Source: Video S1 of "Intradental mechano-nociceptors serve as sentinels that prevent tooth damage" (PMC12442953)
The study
The authors image the trigeminal ganglion of living, anaesthetised, head-fixed mice while stimulating single molars, to find the neurons that innervate the inside of the tooth and ask what they do.

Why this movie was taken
It belongs to the description of the method for finding these neurons in an intact tooth. Adult Ai95D mice were injected as newborns with AAV9-Cre, so that about half of trigeminal sensory neurons, of all sizes, express the calcium sensor GCaMP6f (shown in grey, brighter when calcium rises). Low-voltage electrical pulses (2-4 V, 0.6 Hz, 200 ms each) are delivered to the biting surface of a lower molar (molar 1 or molar 2). Widefield epifluorescence through a 4x objective, acquired at 5 Hz; single panel. No clock or stimulus mark is visible in the two frames seen; playback speed, the length of the white scale bar, and which molar is stimulated when are not stated for the movie.

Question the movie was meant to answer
Does fluorescence change in any cells of the ganglion during the recording, and if so in which cells, where, and with what timing?

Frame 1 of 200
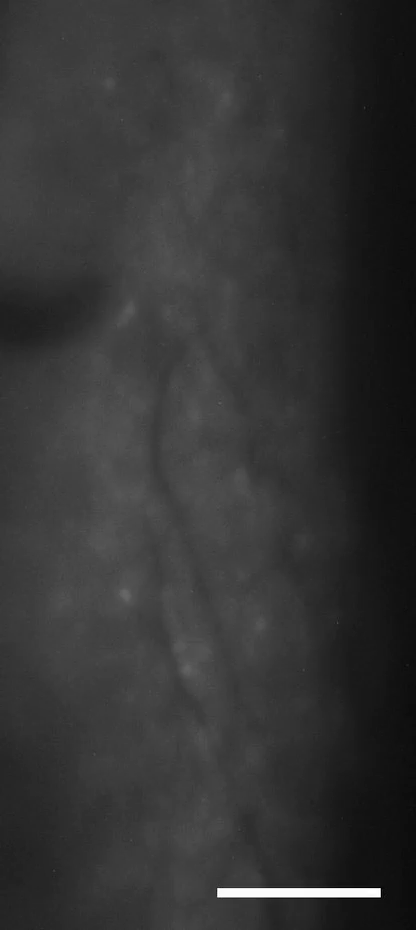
The trigeminal ganglion holds the cell bodies of the sensory neurons that serve the face and mouth. Each neuron is pseudounipolar: one axon branch runs to the periphery, and for a lower molar this travels through the mandibular division and enters the root to end in the pulp and inner dentin, while the other branch runs to the brainstem. A pulse on the biting surface should depolarize those endings. Spikes that reach the soma open voltage-gated calcium channels, and GCaMP6f reports the calcium entry. At 0.6 Hz, pulses arrive about every 1.7 s, or eight acquired frames, so a driven neuron could show separate transients locked to that rhythm. Because only about half the neurons carry the sensor, silent tissue may include unlabelled responders.

In this frame the ganglion looks near baseline. Most somata merge into a dim haze, as expected when widefield light collects resting fluorescence from many depths, and only a few scattered cells stand out modestly. These may express more sensor, lie closer to the surface or hold higher calcium; one frame cannot tell. The dark branching lines between them are probably blood vessels, where haemoglobin absorbs light. No group of cells is strongly lit, so no tooth response is evident yet.

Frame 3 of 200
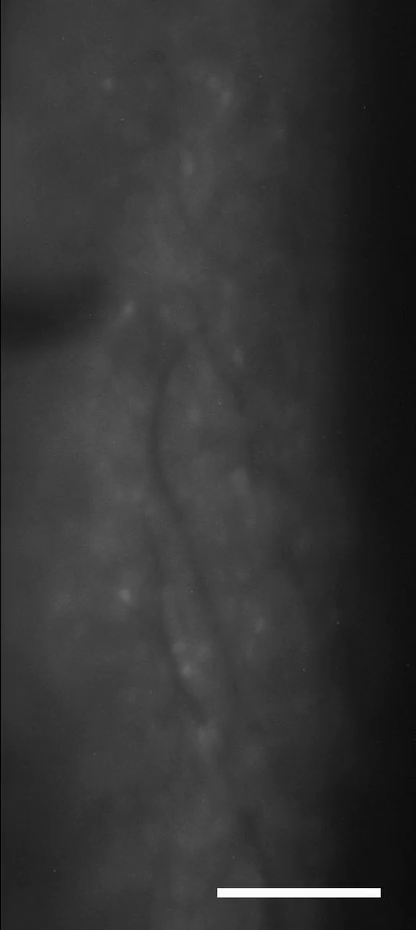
A few scattered small neurons are probably raising their calcium, each on its own, but the evidence is still thin. Over the first three frames the cell beside the right-hand vessel branch gains most, the soma in the ganglion above the dark indentation starts to stand out from the haze, and a small cell below the lower vessel branches brightens too. If each movie frame is one acquired frame, those steps take about 0.2-0.4 s, fast enough for GCaMP6f to report short bursts of spikes.

Tissue movement is an alternative: vessel edges change sharpness and some cells on the right side dim as others gain, as when breathing or pulsation moves somata through focus. The cells that stood out at the start, beside the indentation and left of the main vessel, hold their signal, which favours steady sensor expression or resting calcium over a response. A true transient should decay while its neighbours hold steady, and a tooth-driven one should recur with the pulses and in several cells at once.

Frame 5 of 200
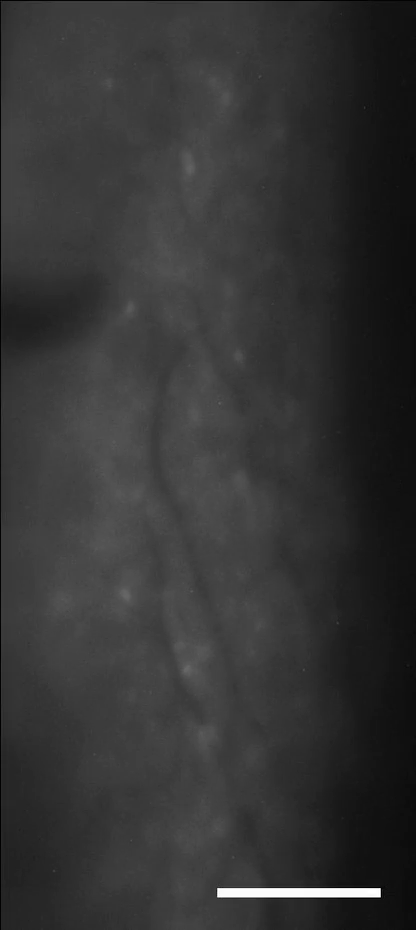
The soma above the dark indentation is the best candidate for a calcium rise: it brightens strongly again in the next frame and then holds, nearly tripling its contrast against the haze since the start. If movie frames match acquired frames, that is a rise over about 0.4 s with no decay yet. This would fit calcium entering during a short burst of spikes and clearing more slowly, as GCaMP6f generally reports. The cell beside the right-hand vessel branch and the small cell below the lower branches also keep gaining, more gradually.

Focus still competes as an explanation, because a few somata right of the main vessel fade and the bright cell to its left softens a little. The cell at the indentation's edge does not change, however. The rising cells are few, small and out of step with one another, so this looks more like separate spontaneous firing than one volley, and too little time has passed to test for the 0.6 Hz rhythm.

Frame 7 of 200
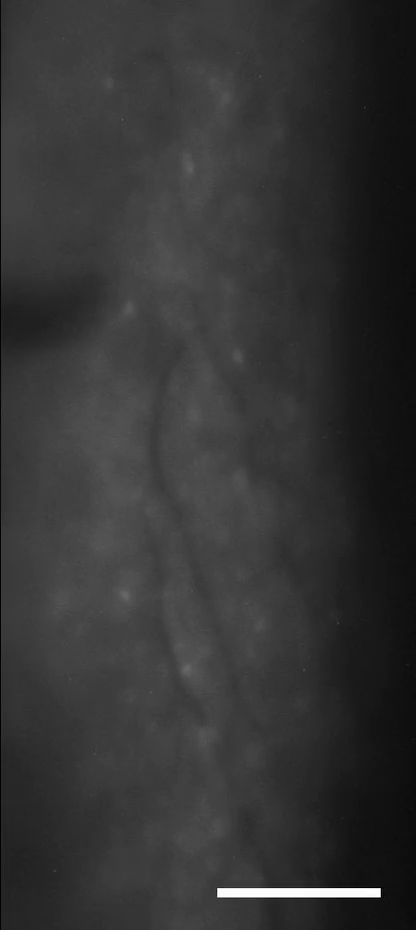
The soma above the dark indentation begins the decay expected after a short burst: its signal drops by frame 7 while the cell left of the main vessel and the one at the indentation's edge hold steady. That isolated fall favours calcium clearance in one active neuron over a focal shift, which should move its neighbours too.

A second, larger soma, on the far right side of the ganglion beyond the vessel fork, brightens over frames 5 to 7, small in size but well above its own fluctuation. If movie frames match acquired frames, the rise takes about 0.6 s. It lights alone, so it is probably spontaneous firing, although the cell beside the nearby vessel branch is still gaining slightly and some local focus change cannot be excluded.

No group of neurons rises together. Only about 1.2 s has passed, less than one pulse cycle, so stimulus locking remains untestable.

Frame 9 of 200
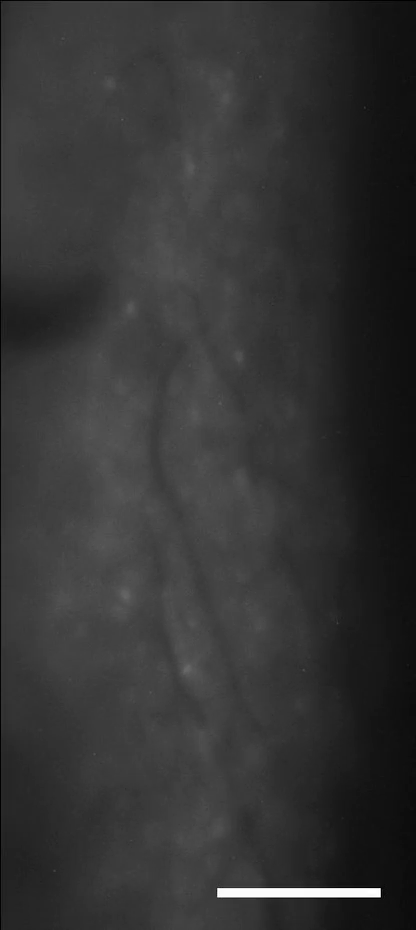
The active cells wind down one by one, and no tooth response has appeared. The soma above the dark indentation keeps falling, the larger soma on the far right is already losing the signal it gained by frame 7, and the small cell below the lower vessel branches dims. Rapid onset followed by slower, separate decays is what calcium clearance looks like after independent bursts. The cell beside the right-hand branch stays bright, so its signal is either sustained calcium or stable sensor now better focused. The upper right-hand vessel branch sharpens, so some focal change does accompany these events.

If movie frames match acquired frames, about 1.6 s has passed, nearly one 0.6 Hz cycle. Ongoing stimulation would probably have driven a shared volley by now, so this may be a pre-stimulus baseline with a little spontaneous firing, although a weak response or unlabelled responders would look the same.

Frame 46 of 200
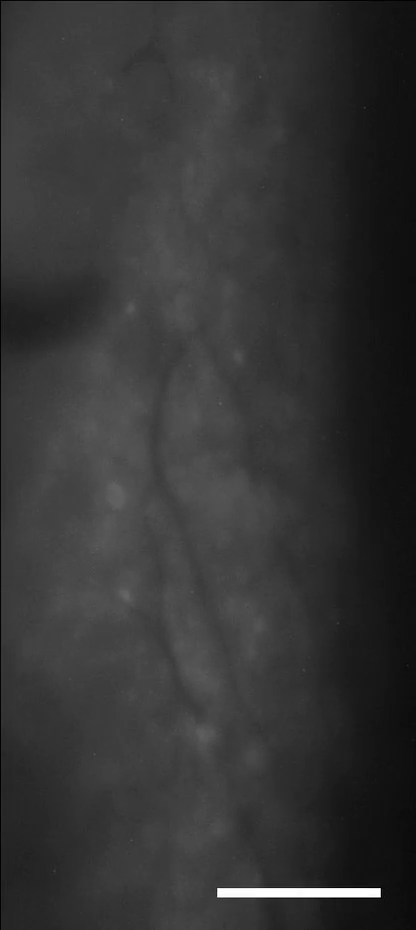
A scattered group of at least 15 neurons now raises its calcium together, the first synchronous volley. The clearest is a round soma left of the main vessel, above the steady bright cell. It appears in a single frame step, about 0.2 s if movie frames match acquired frames. In the same step large somata across the vessel, in and above its fork, and farther down the ganglion all begin to brighten, and the outermost on the left join. Their shared onset fits one afferent volley opening calcium channels in many somata; a molar pulse is a plausible trigger, and recurrence about every eight frames would test it. The steady cell and nearby vessel edges barely change, so a focus shift is unlikely.

Earlier in the interval there was no such group event. Small cells flashed singly instead: the soma above the dark indentation rose abruptly twice more, near frames 16 and 27, and a few others once each at unrelated times. Abrupt rises with slower falls suggest spontaneous firing. A cell between the lower branches faded slowly while an upper vessel sharpened, which fits focal drift.

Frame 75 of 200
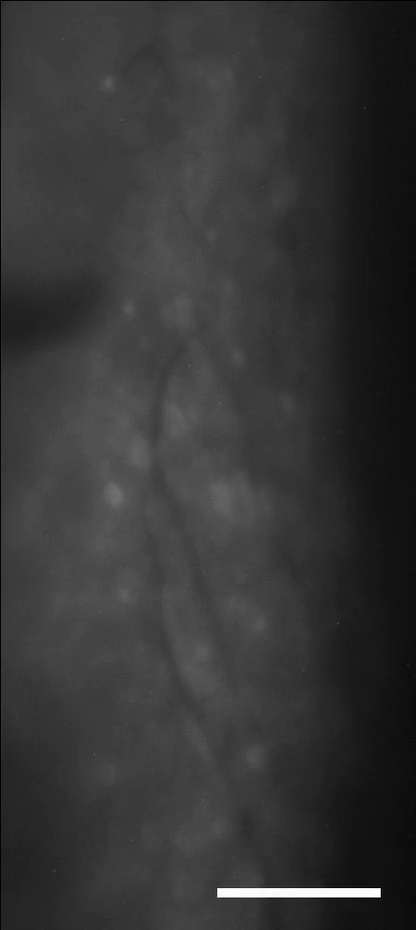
The same scattered group fires together on every cycle, as expected if tooth pulses drive it. After the first volley at 46-47 the next begin near frames 55, 63 and 71, about 8.3 frames apart, which is the 0.6 Hz cycle if movie frames match acquired frames. The frame-46 soma, the large somata across the main vessel, those in and above the fork and those farther down all jump within one or two frames and then decline through frame 75. Rapid calcium entry followed by slower clearance fits each volley, and the tissue hardly moves with them, arguing against focus.

Some cells do not clear fully before the next pulse. The neighbour beside the main vessel responds weakly at first and climbs from volley to volley, and the frame-46 soma also starts each rise from a higher level, so calcium is summing. Spontaneous firing now looks unlikely for this group, though current spreading to periodontal fibres remains possible.

The small cell below dims between about frames 55 and 71, then brightens sharply at 74-75, out of step with the pulses, probably through its own activity or a focus change.

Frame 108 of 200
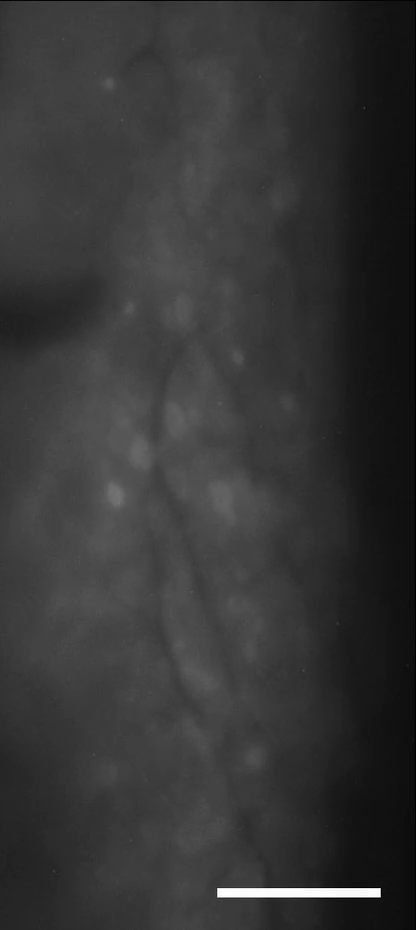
The neurons still fire as a group once per cycle: volleys begin near frames 80, 88, 96-97 and 105, keeping the 8.3-frame spacing that a 0.6 Hz stimulus predicts at 5 Hz. At 105 calcium signal jumps in the frame-46 soma, the pair across the main vessel, the somata in and above the fork and those farther down, peaks by about 106 and declines through 108.

The cells handle the calcium differently. The one of the pair nearer the vessel, and most cells farther down, return almost to rest before each pulse. The frame-46 soma and the other of the pair keep roughly a third to a half of their peak, and the neighbour beside the vessel keeps about two-thirds or more, so its signal has built up over the train. Slower extrusion or more buffering would do this.

The small isolated cell high in the ganglion barely changes, arguing against an overall illumination change. The small cell left of the vessel stayed bright until about 82 and then faded without following the pulses. Periodontal afferents excited by current spread remain possible.

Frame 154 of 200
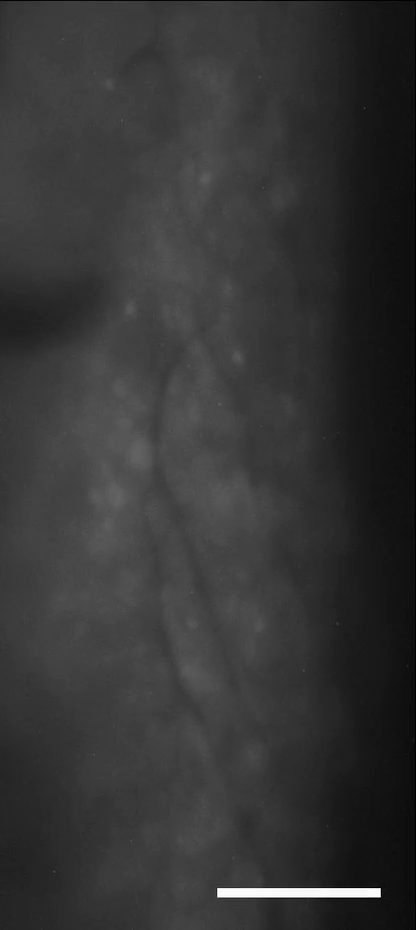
The driven neurons fire five more volleys, near frames 113, 121-122, 130, 138 and 146-147, without missing a cycle. The last comes about 42 frames after the one at 105, or five 0.6 Hz cycles. Calcium signal in the frame-46 soma and the pair across the main vessel climbs over 146-147, peaks by 148, then fades. At 154 the frame-46 soma is still at its trough, but the large soma across the vessel and some cells farther down are already beginning to rise, so the next volley is just arriving.

Recovery differs between cells. The soma of the pair nearer the vessel sinks almost to rest by 152-154, while the neighbour beside the vessel stays distinct; it was dim before the train, so this is calcium carried over from earlier volleys, not high resting signal. Faint somata far left of the vessel light and fade with every volley, as they have from the first, so the pulses also reach deeper or weaker responders.

A dim soma beside the frame-46 cell brightens over about 131-134 and then stays up with little pulsing; a slow calcium rise or focal drift could explain it. The synchrony does not show whether these afferents end inside the tooth or around it.

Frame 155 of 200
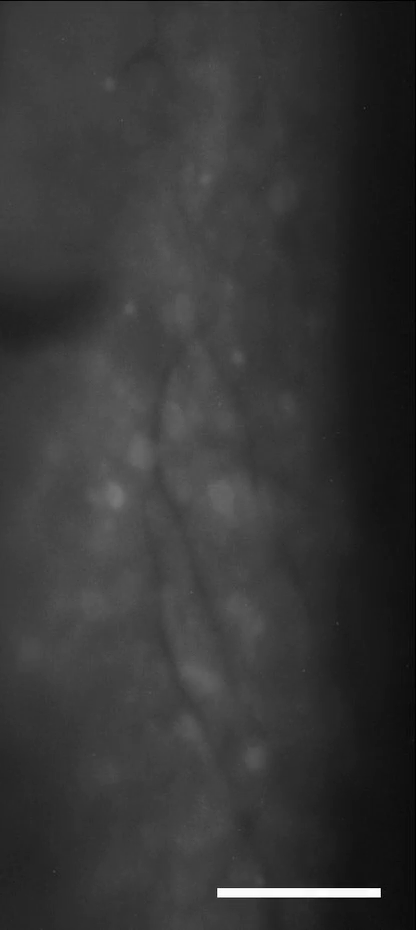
The driven neurons fire the next volley on schedule: the frame-46 soma brightens within one step, and the large somata across the main vessel continue the rise they began at 154. This onset comes about 8.3 frames after the previous one, the interval expected of pulse-driven spiking. The neighbour beside the vessel gains only modestly because it starts from calcium left by earlier volleys.

The same group lights as before, including the somata in and above the vessel fork and those scattered farther down and to the left; this is not new recruitment. The isolated soma below the lower branches responds more strongly than in most recent volleys, while the others keep their usual size. The small bright cell near the right-hand vessel branch stays level, so illumination did not rise overall.

Most responders look larger than the small unsynchronised cells, probably because large-diameter axons have low electrical thresholds. Mouse molars are supplied mainly by large, myelinated neurons (PMC11000636), so this size range fits a dental origin, though it does not exclude periodontal fibres reached by current spread.

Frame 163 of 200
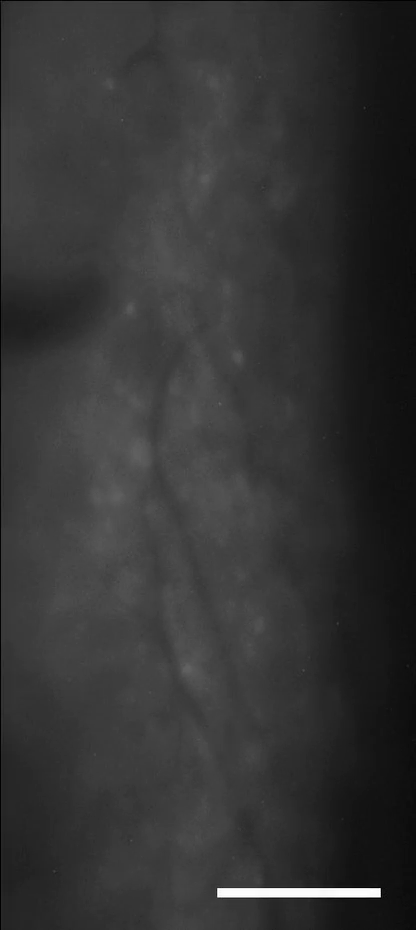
The driven neurons clear the calcium from the last volley, each at its own speed. The signal peaks at about 156-157, then falls. The soma of the pair nearer the vessel and the scattered cells farther down are close to rest by about 160, and the soma in the fork by about 162-163. The frame-46 soma is still distinct at 160, but by 162-163 is no brighter than its dim companion. The neighbour beside the vessel stays the clearest, losing only about a third of its raised signal. If movie frames match acquired frames, the decay constants are roughly 0.4-0.9 s for most of the group and about 1.9 s for the neighbour, differences that probably reflect calcium buffering, extrusion or spike number.

The shared fall of so many cells, near and far, fits one volley ending better than a focus change, although a small spot between the lower branches brightens slowly over the same frames. The small cells near the indentation and right-hand vessel branch stay visible.

On the earlier rhythm the next pulse is due at about frame 163. No cell has begun to rise yet, so this is either the last moment of the trough or the end of the train.

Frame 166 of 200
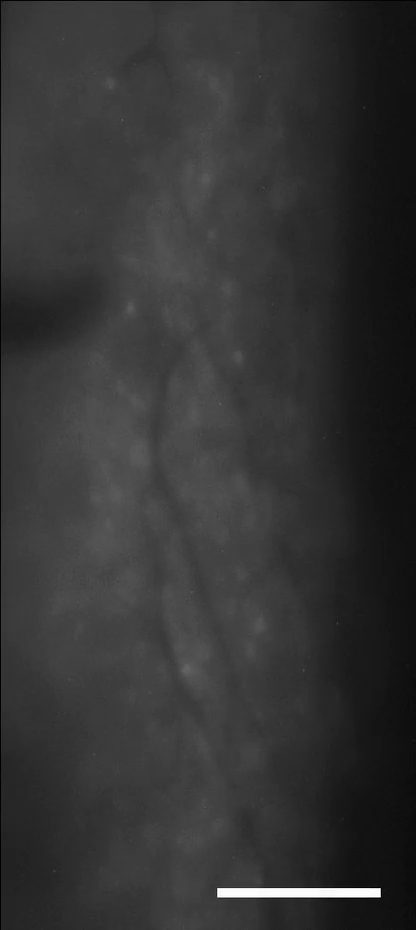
The driven neurons miss the volley expected at about 163-164 and keep clearing calcium instead. The neighbour beside the main vessel, until now the clearest responder, fades steadily from 163 to 166, and the frame-46 soma sinks to the level of the haze around it. No responder shows the abrupt rise that marked all the earlier volleys.

If movie frames match acquired frames, 11 frames have passed since the onset at 155, against about 8.3 per cycle. Because the whole group falls silent together, a stop in stimulation, perhaps to change molars, is likelier than separate failures in each neuron. The neighbour's continued fall shows that much of its raised level was calcium left over from earlier pulses.

Small cells near the indentation and right-hand vessel branch persist. A small spot above the fork and another between the lower branches brighten quickly at about 164-165, separately from the driven group, as spontaneously firing cells would, although local focus could add to it.

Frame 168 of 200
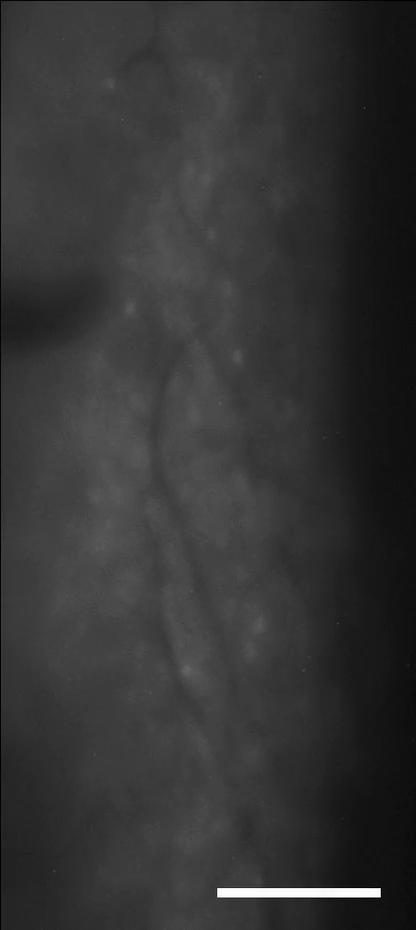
The driven neurons stay silent, and their calcium settles toward the resting level. The neighbour beside the main vessel is the last responder with an obvious raised signal, and over 167-168 it goes on fading at the pace it has kept since the last volley. That smooth course is what calcium clearance without new spikes should give, so no focus change is needed to explain it. The frame-46 soma and the large cells across the vessel are already near their pre-volley level, and no responder shows an abrupt rise.

The small cells near the indentation and right-hand vessel branch, and the one between the lower branches, persist, so the tissue is still in view and the sensor still visible.

If movie frames match acquired frames, 13 have passed since the onset at 155. A pause in stimulation remains the likeliest explanation, but only one expected volley is missing so far; the next would fall near 171-172 and is the better test.

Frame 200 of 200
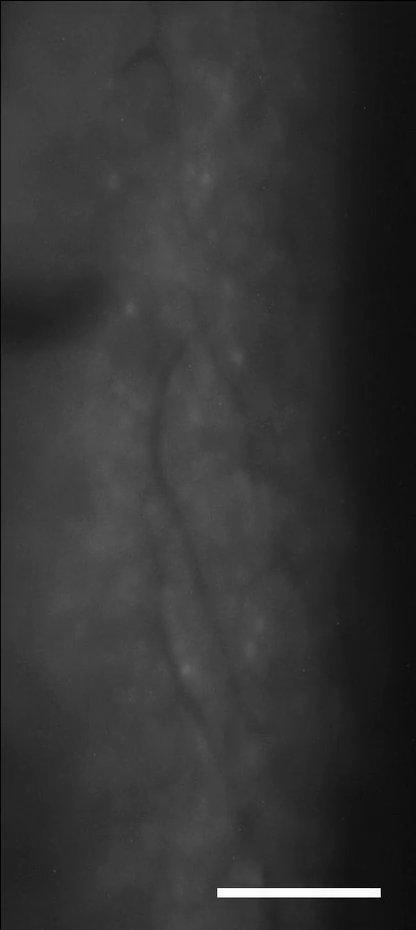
The driven neurons return to rest and stay there, which strengthens the case that stimulation stopped or moved to a tooth whose neurons do not respond here. If movie frames match acquired frames, the earlier rhythm predicts volleys near 171-172, 180, 188 and 196-197. None comes: neither the frame-46 soma, nor the large cells across the main vessel, nor those in the fork or farther down rise abruptly at any of those times.

The neighbour beside the vessel finishes clearing last, by about frame 187. The responders end at the same contrast against the haze that they had before the first volley, so calcium clearance alone accounts for their disappearance, without focal drift. The silence is not a loss of view either: a few small cells still flash singly, such as one between the lower branches around 170-178 and, weakly, the soma above the dark indentation near 185, out of step with one another.

The movie therefore shows a scattered, mostly large-bodied group firing in time with probable tooth pulses, then falling silent, while some small cells flicker on their own schedule. It cannot separate inner-tooth from periodontal afferents.

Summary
Trigeminal neurons carry tooth signals to the brainstem. Spikes reaching their somata open calcium channels, and GCaMP6f reports the calcium entry. A scattered group of about 18 somata fires 14 synchronous volleys between frames 46 and 155, spaced 8.34 frames apart. A 0.6 Hz stimulus sampled at 5 Hz predicts 8.33, so movie frames very probably match acquired frames, making the recording about 40 s long.

For the first 9 s there was no group event, only isolated flashes in single, mostly small cells. From about 9 to 31 s the scattered, mostly large-bodied group fired together every 1.7 s, nearly all of it from the first volley. Calcium rose within one or two frames. Most cells cleared it with time constants of about 0.4-0.9 s, but the neighbour beside the main vessel took about 1.9 s and so summed calcium over the train. After frame 155 most cells were at rest by about 34 s and the neighbour by about 37 s, and none of the next four expected volleys came. Stimulation therefore probably ran as one train, although the movie carries no stimulus mark.

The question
Yes. Fluorescence changes in a scattered group of somata on both sides of the main vessel, in and above its fork, between and below the lower branches, far to the left and high in the ganglion. Each responds at every volley, in step, while the tissue hardly moves. A second, weaker kind of change is seen in some small cells, which brighten singly and at unrelated times, before, during and after the train. In the quiet periods their abrupt rises far outnumber abrupt falls, which favours spontaneous calcium transients, though focus changes also occur. The movie cannot show which molar was stimulated, whether the afferents end in pulp, dentin or periodontium, or how unlabelled neurons behave. A later protocol describes this kind of stimulation as selective for neurons inside the tooth, with loss of specificity as a risk above 100 microamps (PMC12969412), but no current reading accompanies this movie.

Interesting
1. Every driven soma answers every pulse. This suggests secure spike conduction into the soma. In the frame-46 soma the peak stays nearly level while the step per pulse shrinks from about 20 to 12 grey levels, because calcium left from earlier pulses raises the starting point; sensor saturation or fewer spikes could add to this. I am confident about the reliability, less about amplitude, because a cycle of 8.34 frames shifts the sampling phase. Faster imaging or electrophysiology would count spikes per pulse.

2. Small bright cells do not follow the pulses, although several flash on their own. Their apparent diameters are about half those of the driven somata, though blur inflates deep cells. Retrograde tracing in mice finds about 50 large, myelinated neurons per molar (PMC11000636), so the small cells may innervate other tissue, or low voltage may select low-threshold axons; some could even be non-neuronal. Confidence is high for the contrast and low for the cause. Stepping up the voltage and staining for NF200 would test this.

3. Faint pulse-locked brightening extends along the kymograph line beyond the soma. It is strongest over blurred patches left of the main vessel that follow the volley time course, so it is probably light from deeper, out-of-focus responders, with a little stray light over the rest of the field. A twitch is unlikely because no measurable displacement accompanies the pulses. Two-photon imaging would resolve the deeper cells, and local anaesthetic in the tooth would test the source.

